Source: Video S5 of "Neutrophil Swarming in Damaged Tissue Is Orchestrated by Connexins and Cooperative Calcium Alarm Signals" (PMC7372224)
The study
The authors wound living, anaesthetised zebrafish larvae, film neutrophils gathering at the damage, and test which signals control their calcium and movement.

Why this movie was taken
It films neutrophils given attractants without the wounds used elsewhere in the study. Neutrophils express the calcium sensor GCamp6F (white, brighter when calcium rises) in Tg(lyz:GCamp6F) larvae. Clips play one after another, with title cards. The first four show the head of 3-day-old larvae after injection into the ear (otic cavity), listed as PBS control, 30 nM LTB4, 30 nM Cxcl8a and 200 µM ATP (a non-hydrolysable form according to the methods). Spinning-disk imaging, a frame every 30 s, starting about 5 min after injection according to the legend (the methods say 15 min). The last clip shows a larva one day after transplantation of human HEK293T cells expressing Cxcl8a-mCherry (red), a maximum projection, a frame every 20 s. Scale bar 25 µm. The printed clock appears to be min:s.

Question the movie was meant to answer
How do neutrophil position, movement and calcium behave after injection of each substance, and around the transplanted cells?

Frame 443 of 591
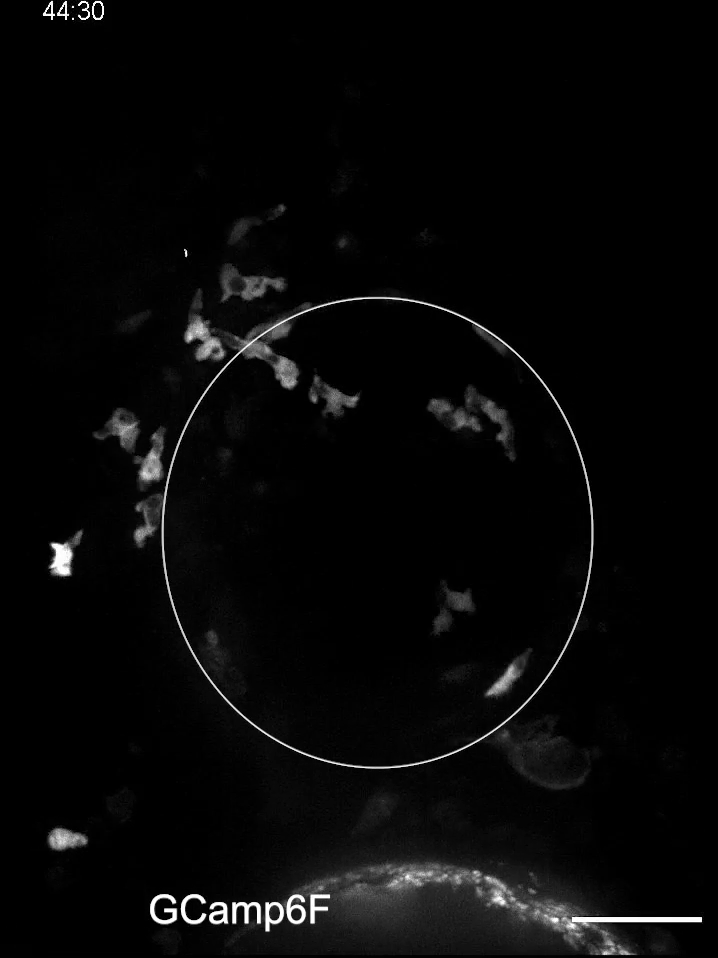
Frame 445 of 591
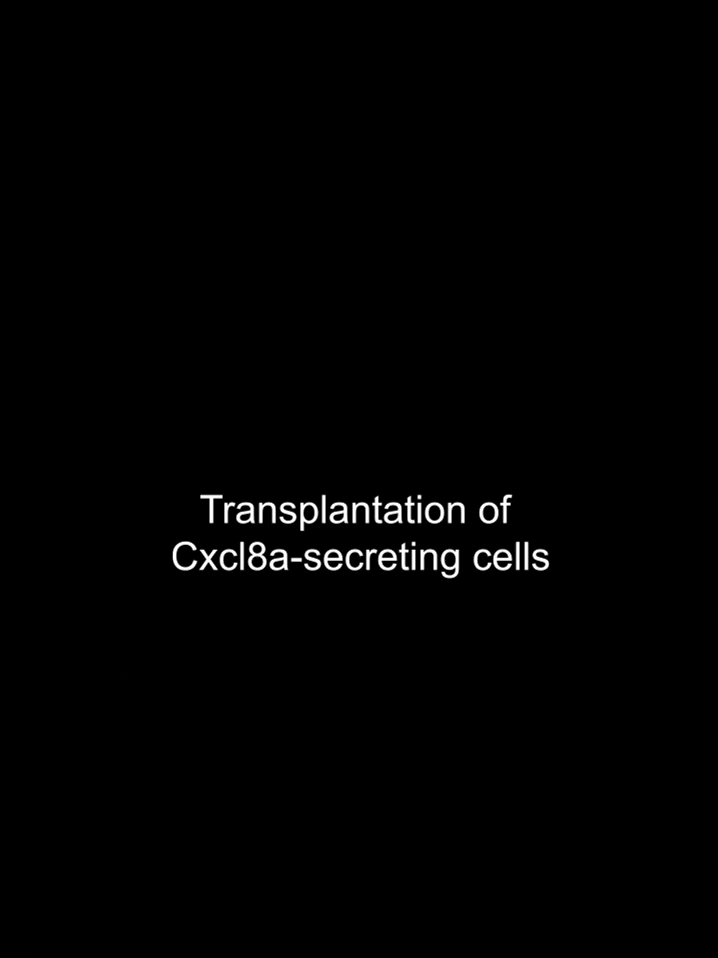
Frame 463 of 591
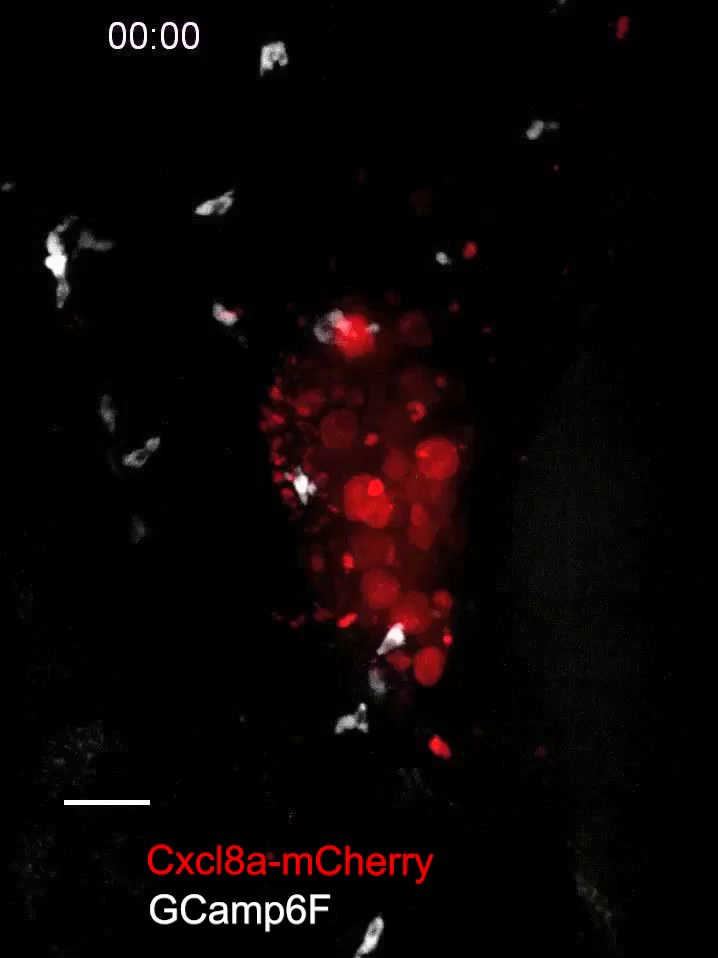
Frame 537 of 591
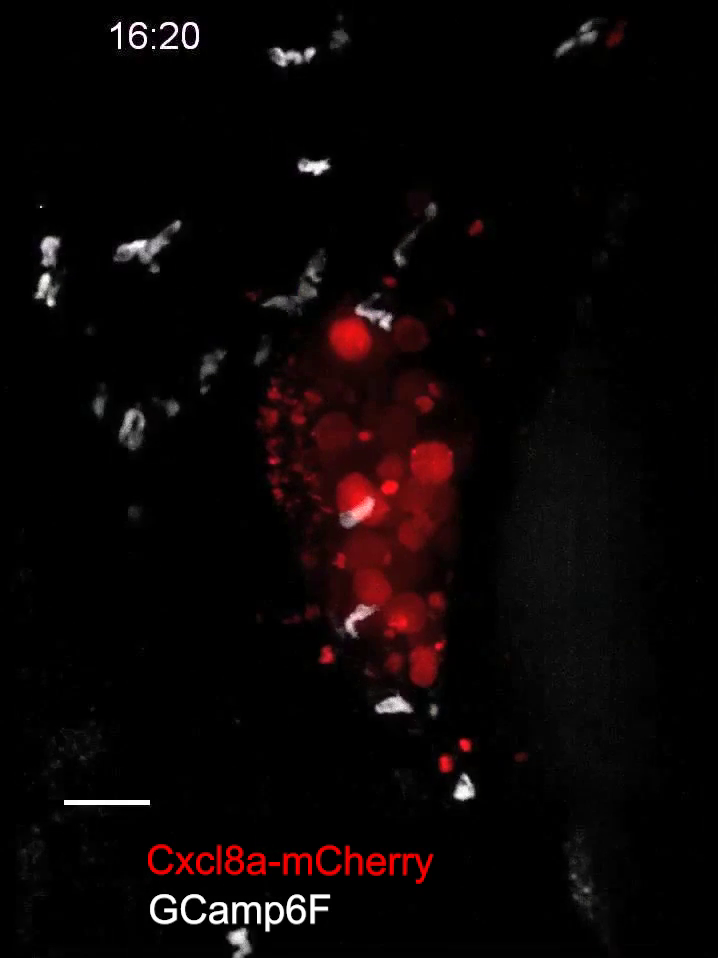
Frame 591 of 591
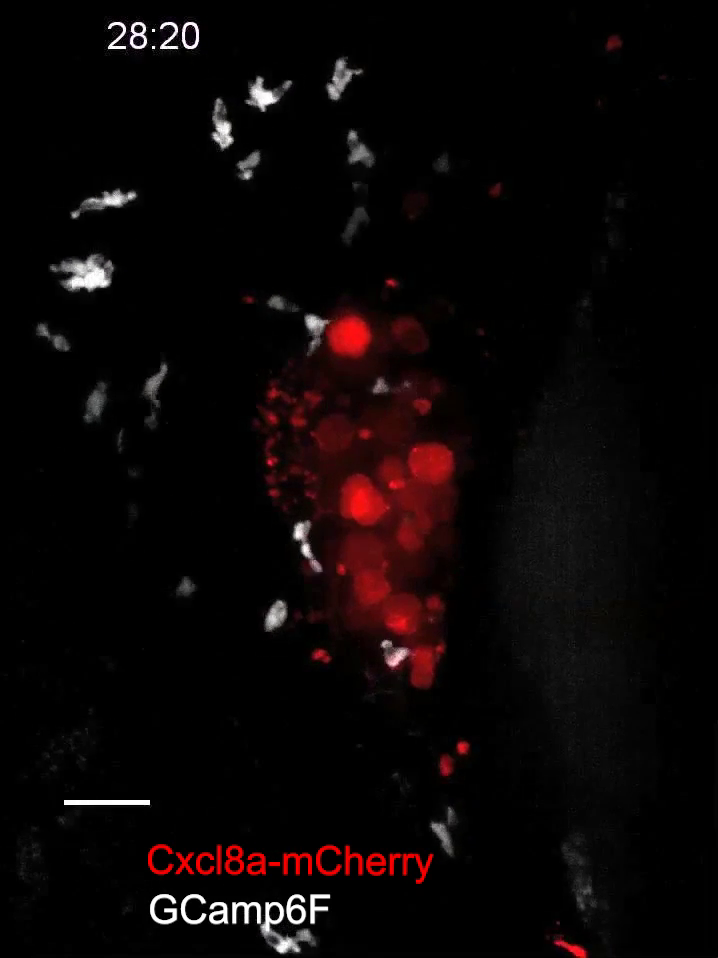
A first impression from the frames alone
One very bright human cell is visited again and again. Seen: neutrophils overlap or touch this cell at 00:00, 02:00, 09:20, around 13:20-17:00, at 20:40 and near the end, with several different cells probably involved. Other parts of the graft face get fewer visits. Inference: strong Cxcl8a-mCherry production may make this cell a local hotspot. It also sits at the tip nearest the neutrophil supply, and it may be stressed or dying, so position and damage cues compete with dose.

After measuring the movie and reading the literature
Neutrophils keep meeting one bright graft cell
In one transplanted clump of human cells, the cell glowing brightest for an attractant protein was overlapped by fish neutrophils in 57 of 86 time points, by about three or four individuals of which two came back, but another bright cell was never touched and other edge spots were as busy, so brightness is not shown to be the reason.

Four decisive tests cannot be run here: contact in depth, mCherry-only grafts, a death marker and a second graft. What follows is one target cell in one clip.

A clump of human cells secreting Cxcl8a sits in a zebrafish larva. The first reader noticed that the brightest cell, at the upper tip, is touched again and again. That is there. After removing repeated frames, a neutrophil overlaps or abuts it in 57 of 86 time points, the most of 13 human cells scored, in bouts of 3.7 and 15.3 minutes. Roughly three or four individuals take part, and two return. One leaves, reverses and comes back from about 29 to 3 um. Another arrives from the upper right, moves off, recrosses the cell and trails a thin process.

The contrast with the rest of the graft is weaker than stated. Spots on the left and lower edges are occupied in 83 and 78 of 86 frames, the first mostly by one lingering neutrophil. Along the outline the target lies at the 92nd percentile for contact and the 82nd for visitors. It does stand out from surrounding tissue: only 2.1% of equal discs across the field, and none just above the graft, reach 57.

The dose explanation is not supported. A second bright cell has no contact, one nearly as bright has 26 frames and a dim one 34. Red signal does not predict contact across cells or along the edge. Nearby neutrophils show no net movement towards the target, though the same calculation detects approach to the LTB4 cluster. These tests are weak: the display saturates, fluorescence is not secretion, and the untouched bright cell lies on a face that no neutrophil reaches.

Damage is untested. The cell does not shrink, and three tracks measured on and off it have similar calcium signal, although visitors are brighter than the average neutrophil.

My preferred account, an exposed edge scanned back and forth, is inferred at about even odds. Distance from the upper-left neutrophils failed to predict contact, and general traffic does not explain the count.

The source paper reports accumulation and calcium; Figure S4D shows apparently this graft, but human cells are not scored individually. Figure 4 has no graft. Repeated visits to islet hotspots with uneven cxcl8a, and revisits with tethers at transformed cells, are already published. What is left is a contact count in one engineered graft.

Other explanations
1. Local Cxcl8a hotspot from a strong producer, about 20%. For: brightest, most contacted of 13 (57/86), two returns, contact concentrated above surrounding tissue. Against: c467_436 0/86, c508 26/86, dim c392 34/86; no radial bias. c467_436 lies on the right face, where nothing is contacted, so it is a weak counterexample. Fluorescence kept in a cell need not equal secretion (inference).
2. Damage or stress cue, about 15%. For: round, very bright, at the margin; trailing process. Visitors' GCaMP medians are 89-143 against 78 for all neutrophil detections, which could mean higher calcium but also red bleed, sensor level or thickness. Against: in the 3 tracks measurable both on and off the cell the values are close (104/98, 117/115, 143/130); the cell does not shrink (contact-free area 1216-1308 px early, 1312-1352 late; red sum 257,000-277,000 early, 280,000-292,000 late). No death marker.
3. Projection only, about 15%: neutrophils pass above or below. For: maximum projection; core overlap 32/86. Against: some wrap round and reverse at the outline.
4. Colour-bleed or compression artefact: unlikely as main cause, since frames 480-501 and 571-591 give no contact with the same mask.

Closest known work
PMC9444341 (opened, passages), nearest: neutrophils 'repeatedly visited a few hotspots' in the zebrafish islet; recruitment needs beta-cell Cxcl8a, and uneven cxcl8a is proposed as a component of the signal. Differs: endogenous stressed cells, macrophage marking.
PMC3001901 (opened, passages): leukocytes contact RAS-transformed cells, leave tethers, can be drawn back; a neutrophil twice visits a pair of cells. Differs: target, H2O2 as cue.
PMC6856356 (opened, passages): same kind of graft; neutrophils contacting it take up Cxcl8a-mCherry, normalised to the transplant, not per source cell in the passages read.
PMC7372224 (source, opened): accumulation and calcium only.
PMC6125480 (opened, passages): Cxcr1-dependent recruitment to Kras astrocytes, but neutrophils rarely pause or contact them.
Left as new: only a per-cell contact count in one engineered Cxcl8a graft.

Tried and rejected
Repeated frames removed. Three mask thresholds keep the target first. Red versus contact, per cell and along the edge with circular shifts, found nothing, but power is low (13 cells, one graft) and these correlation tests have no positive control. Distance from the upper-left group failed as predictor. Directional pull: none; its positive control in the LTB4 clip worked, but automatic tracks merge touching cells, so brief individual returns are averaged away. A general busy-route account was tested with equal discs away from the cell and weakened. A red speck near (280,390) at frames 528-531 was checked as possible neutrophil cargo; it has little neutrophil signal at its peak and cannot be traced to the bright cell.

